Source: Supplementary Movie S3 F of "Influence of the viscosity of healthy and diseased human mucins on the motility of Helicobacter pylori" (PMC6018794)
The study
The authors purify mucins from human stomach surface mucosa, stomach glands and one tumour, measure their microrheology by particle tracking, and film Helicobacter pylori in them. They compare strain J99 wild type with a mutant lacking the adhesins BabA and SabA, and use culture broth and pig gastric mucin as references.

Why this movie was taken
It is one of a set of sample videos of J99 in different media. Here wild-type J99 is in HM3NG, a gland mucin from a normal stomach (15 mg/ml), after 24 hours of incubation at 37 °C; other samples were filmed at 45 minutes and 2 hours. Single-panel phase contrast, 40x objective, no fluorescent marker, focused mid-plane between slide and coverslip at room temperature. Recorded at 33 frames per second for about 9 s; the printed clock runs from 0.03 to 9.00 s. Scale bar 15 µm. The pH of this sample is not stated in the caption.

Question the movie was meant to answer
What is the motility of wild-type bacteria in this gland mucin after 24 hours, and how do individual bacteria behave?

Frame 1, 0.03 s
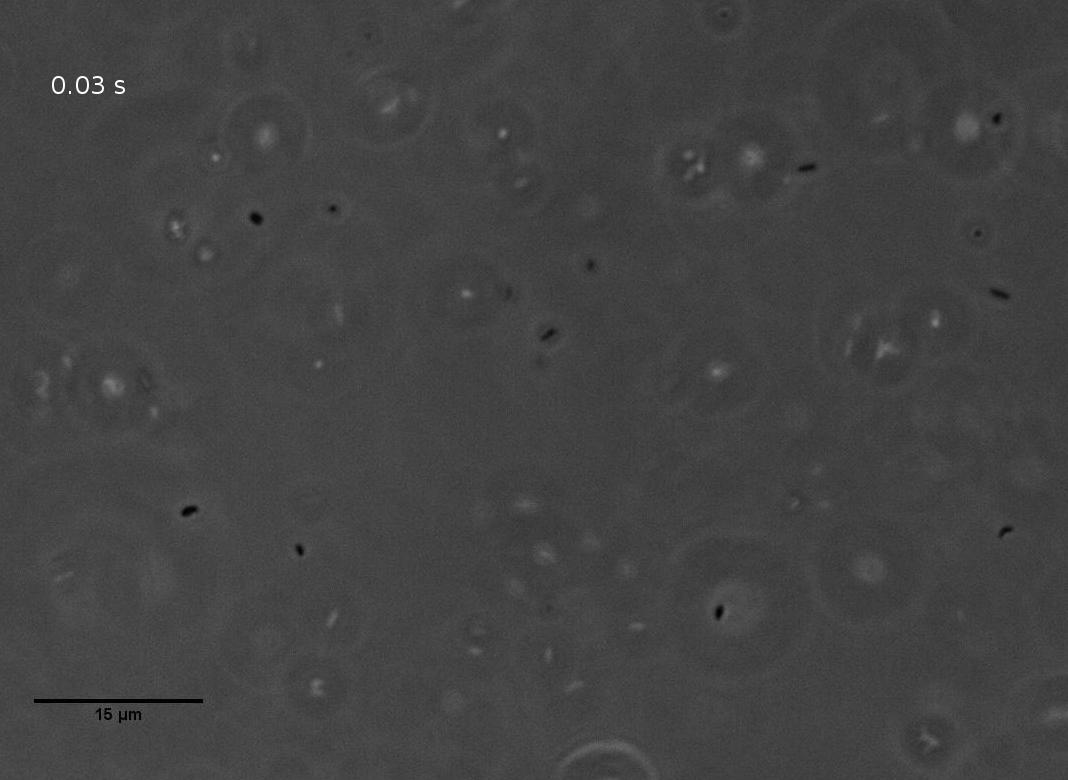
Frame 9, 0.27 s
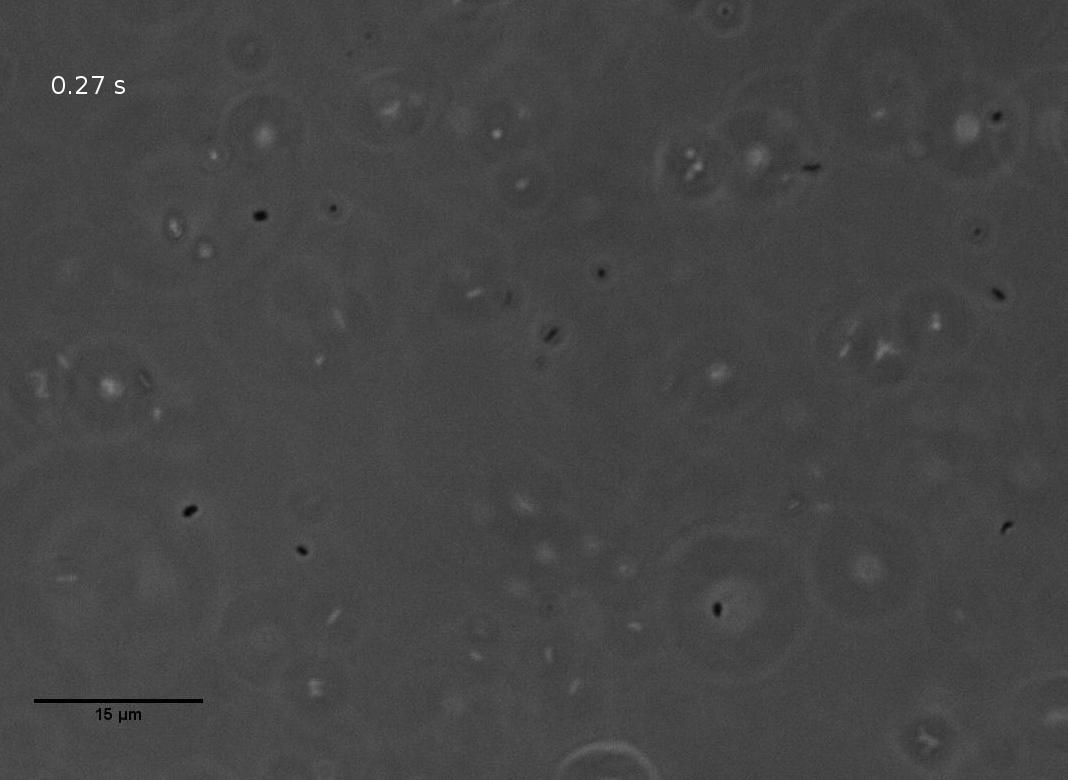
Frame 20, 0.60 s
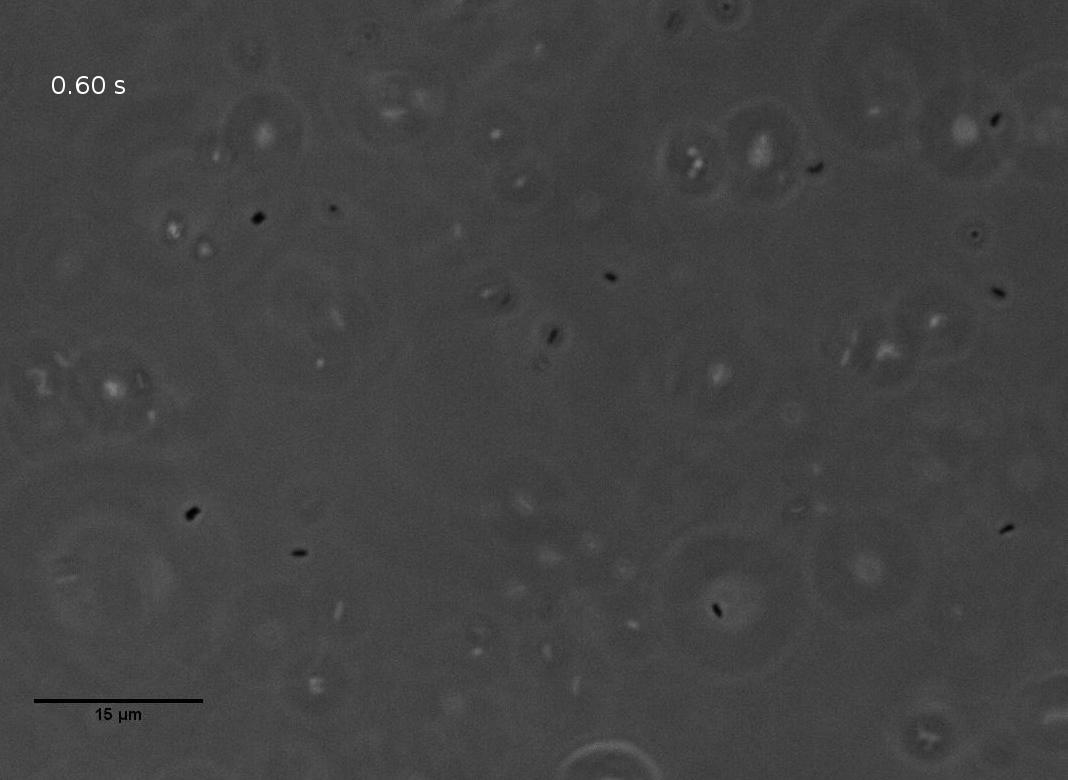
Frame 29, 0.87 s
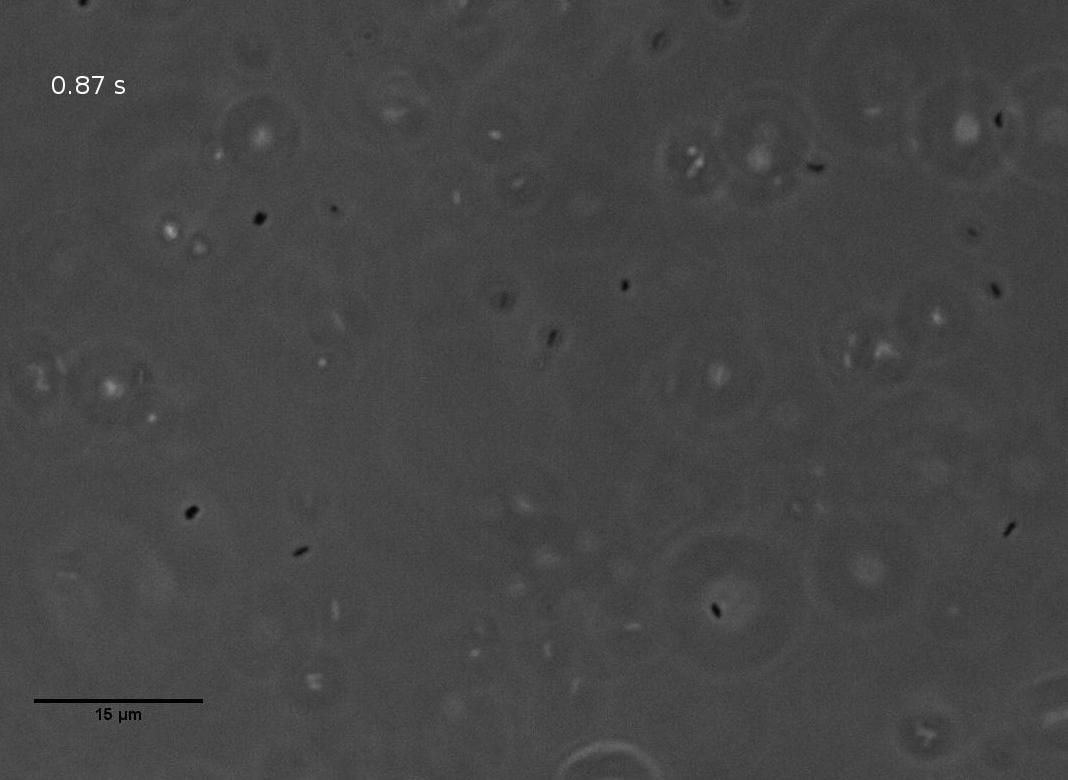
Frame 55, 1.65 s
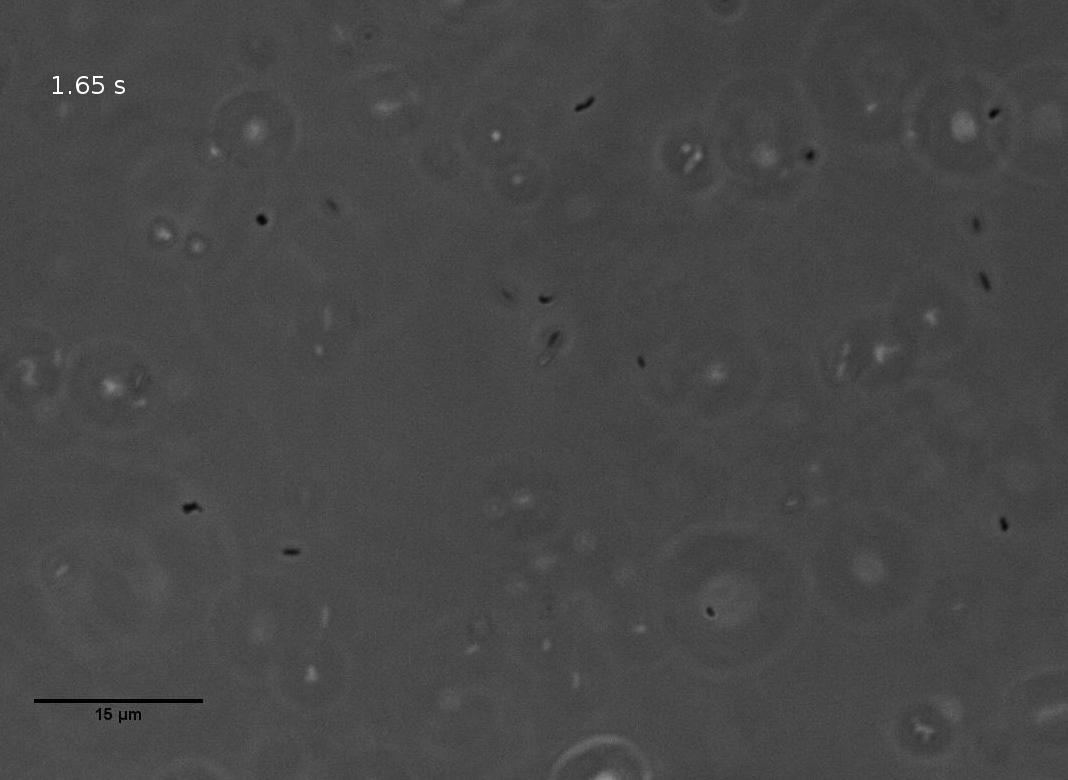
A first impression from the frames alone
A linked pair of bacteria travels slowly and persistently along its own axis for the whole movie, between the speed of swimmers and that of drifting cells. The dark end-to-end pair near 5.9 s seems to be the same object as the two faint end-to-end rods beside the Y-shaped cell in the first frame. The contact sheets show a continuous track: pale at first, then the leading rod darkens (about 3.4-4.1 s), then both are dark (about 5.1-6.0 s), then both turn pale again by about 7.5-9 s. I estimate by eye a net shift of 11-12 µm in 9 s, about 1.0-1.6 µm/s on one heading, roughly along the line joining the rods. The adjacent Y-shaped cell shifts only about 1.5 µm. Diffusion at the roughly 0.1 µm²/s given in the notes predicts about 2 µm rms, so chance motion is very unlikely. Staying together for 9 s while changing depth also argues against chance alignment. A possible cause is an unseparated daughter pair in which one cell, or two poorly coordinated cells, drives a doubled load. The notes treated the two rods only in pieces and did not report this slow directed class. It would be missed by a swimmer/non-swimmer split.

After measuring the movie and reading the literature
Two joined stomach bacteria swim slowly together
In one movie, one end-to-end pair of Helicobacter cells travels slowly along its shared axis for nine seconds while four nearby objects barely move; why the two cells are joined, and why they are slow, was not tested.

What could not be tested comes first. There is no membrane or flagellar label, no division is seen, and a body-wobble test was inconclusive. So the cause of the link and the source of thrust remain open, and the finding rests on one pair in one movie.

The object is real. One end-to-end pair of rods can be followed from the first frame to the last. It starts pale beside the Y-shaped cell, darkens as it crosses the focal plane, and turns pale again lower down. The leading rod passes each focus stage first, as one inclined object moving forward through depth should.

Both rods moved at about 1.5 um/s by the printed bar, almost ballistically (exponents 1.85 and 1.89). Unseeded trackers gave 1.5-1.6 um/s. The midpoint moved 11.8 um in 9 s. Four of four neighbours moved 0.4-1.6 um in different directions, so drift fails, and the exponent rules out diffusion. Motion follows the pair's own axis (median difference about 1 degree), and axis and heading turn together (r = 0.66). This supports a linked, actively moving unit.

Some measurements go against a stiff link. Rod angles were uncorrelated early (r = 0.08), though moderately correlated later (r = 0.52), and spacing ranged from 1.35 to 2.5 um. Tilt may explain this; so may a hinge or a loose attachment.

Each rod is about as long as a whole cell in this field. Two daughters late in division, or just after it, is the simplest inference; sticking by adhesin or mucus cannot be excluded.

A separate slow class is not established. The paper reports very broad speeds, its run-speed histogram begins near 1 um/s, and its motile cut-off would include the pair. Slow single cells appear to be present too, but only in short tracks not checked closely. No other object was shown to hold this speed for 9 s. The bar is also uncertain: native pixels would raise speeds about 1.8-fold.

No second pair was established in five other movies, but only one candidate was inspected, and one in the main movie was left unchecked.

The passages of the paper that I read do not mention pairs, although the authors say bacteria may be dividing with time. The supplementary speed plot S5 was not viewed. The nearest known result is motile Salmonella doublets, which also swim straight. What is left as new is one H. pylori example in human mucin. Testing it needs many doublets compared with single cells from the same field, with membrane and flagella labelled.

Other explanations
1. Drift or flow. For: a few other cells shift 1-3 um. Against: 4 of 4 neighbours moved 0.4-1.6 um in differing directions and median field drift is about 0. 0.02.

2. Brownian motion. Against: exponents about 1.9, all eight 1 s steps in one general direction, 11.8 um net. Under 0.01.

3. Sinking. For: depth changes steadily through focus. Against: in-plane motion follows the turning body axis and neighbours do not share it. 0.03.

4. Two different pairs, or two independent cells in line. For: early rod angles uncorrelated (r = 0.08), spacing varies, main tracks hand seeded. Against: unbroken views, lasting association, co-turning, and an unseeded track over frames 1-263. 0.07.

5. Cells stuck by adhesin or mucus rather than daughters. For: wild type carries BabA and SabA; clustered cells are present; a third rod comes to lie beside the pair at the end. Against: tidy end-to-end joint of two similar-length rods. 0.35 as the type of link; not tested.

6. Opposed motors at the outer poles cause the slowness. For: opposed bundles slow H. suis (PMC6158295). Against: no flagellar evidence here, and the paper's speed histogram reaches down to about 1 um/s without invoking pairs. 0.2 as cause of slowness; not tested.

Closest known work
Nearest: PMC9325389 (opened by keyword passages). Salmonella doublets, waist-bearing cells anticipating division, are motile and swim straighter than singlets at no discernibly different average speed. Same: a two-cell unit swims persistently. Differs: Salmonella, motile threshold above 5 um/s, near-surface swimming, populations compared; here one H. pylori pair at about 1.5 um/s. Left as new: only the single example in H. pylori in human gland mucin.

PMC6158295 (opened by passages): bipolar H. suis swims fast and ballistically in extended/wrapped mode and slowly when bundles oppose. Same: possible two-ended propulsion. Differs: single cells with imaged bundles.

PMC10058440 (opened): Helicobacter motility review; no match for dividing, division, doublet, chain or daughter.

PMC6018794 (source, opened): broad speeds and a remark on division; no pair in the passages read.

PMC7332011 and PMC3228812 (Campylobacter, opposed flagella and division): found in search, not opened.

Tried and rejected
A separate slow class: not established. Crude slow-directed tracks (0.8-3 um/s): main 10 of 175, of which at least 2 are the target pair; HM3NG mutant 11 of 191; HM5T 8 of 245; PGM 14 of 198; BB10 14 of 132; HM1NS 5 of 200. These are not verified cell counts: they include fragments, ring artefacts and drift, and several straightness values exceed 1. In the dark-cell tracker, two short tracks in this movie (2.1 um/s, frames 240-300; 3.0 um/s, frames 141-194) look like slow single cells but were not checked in close view. They last about 2 s, so no other object was shown to keep 1-2 um/s for 9 s.

Linked pairs elsewhere: candidate counts were main 14, HM3NG mutant 24, HM5T 15, PGM 1, BB10 23, HM1NS 3, many of them duplicates. The target was recovered (frames 1-63, 5 degrees from its axis). A second main-movie candidate at about (696,168), frames 1-63, 9-14 degrees, 1.2 um/s was not inspected, nor were those at 13 degrees in BB10 and HM5T. The one inspected, in HM5T, was a single curved cell with a halo.

Wobble to find the driving rod: no clean shared peak. Repeated or spliced frames: none found from frame differences.

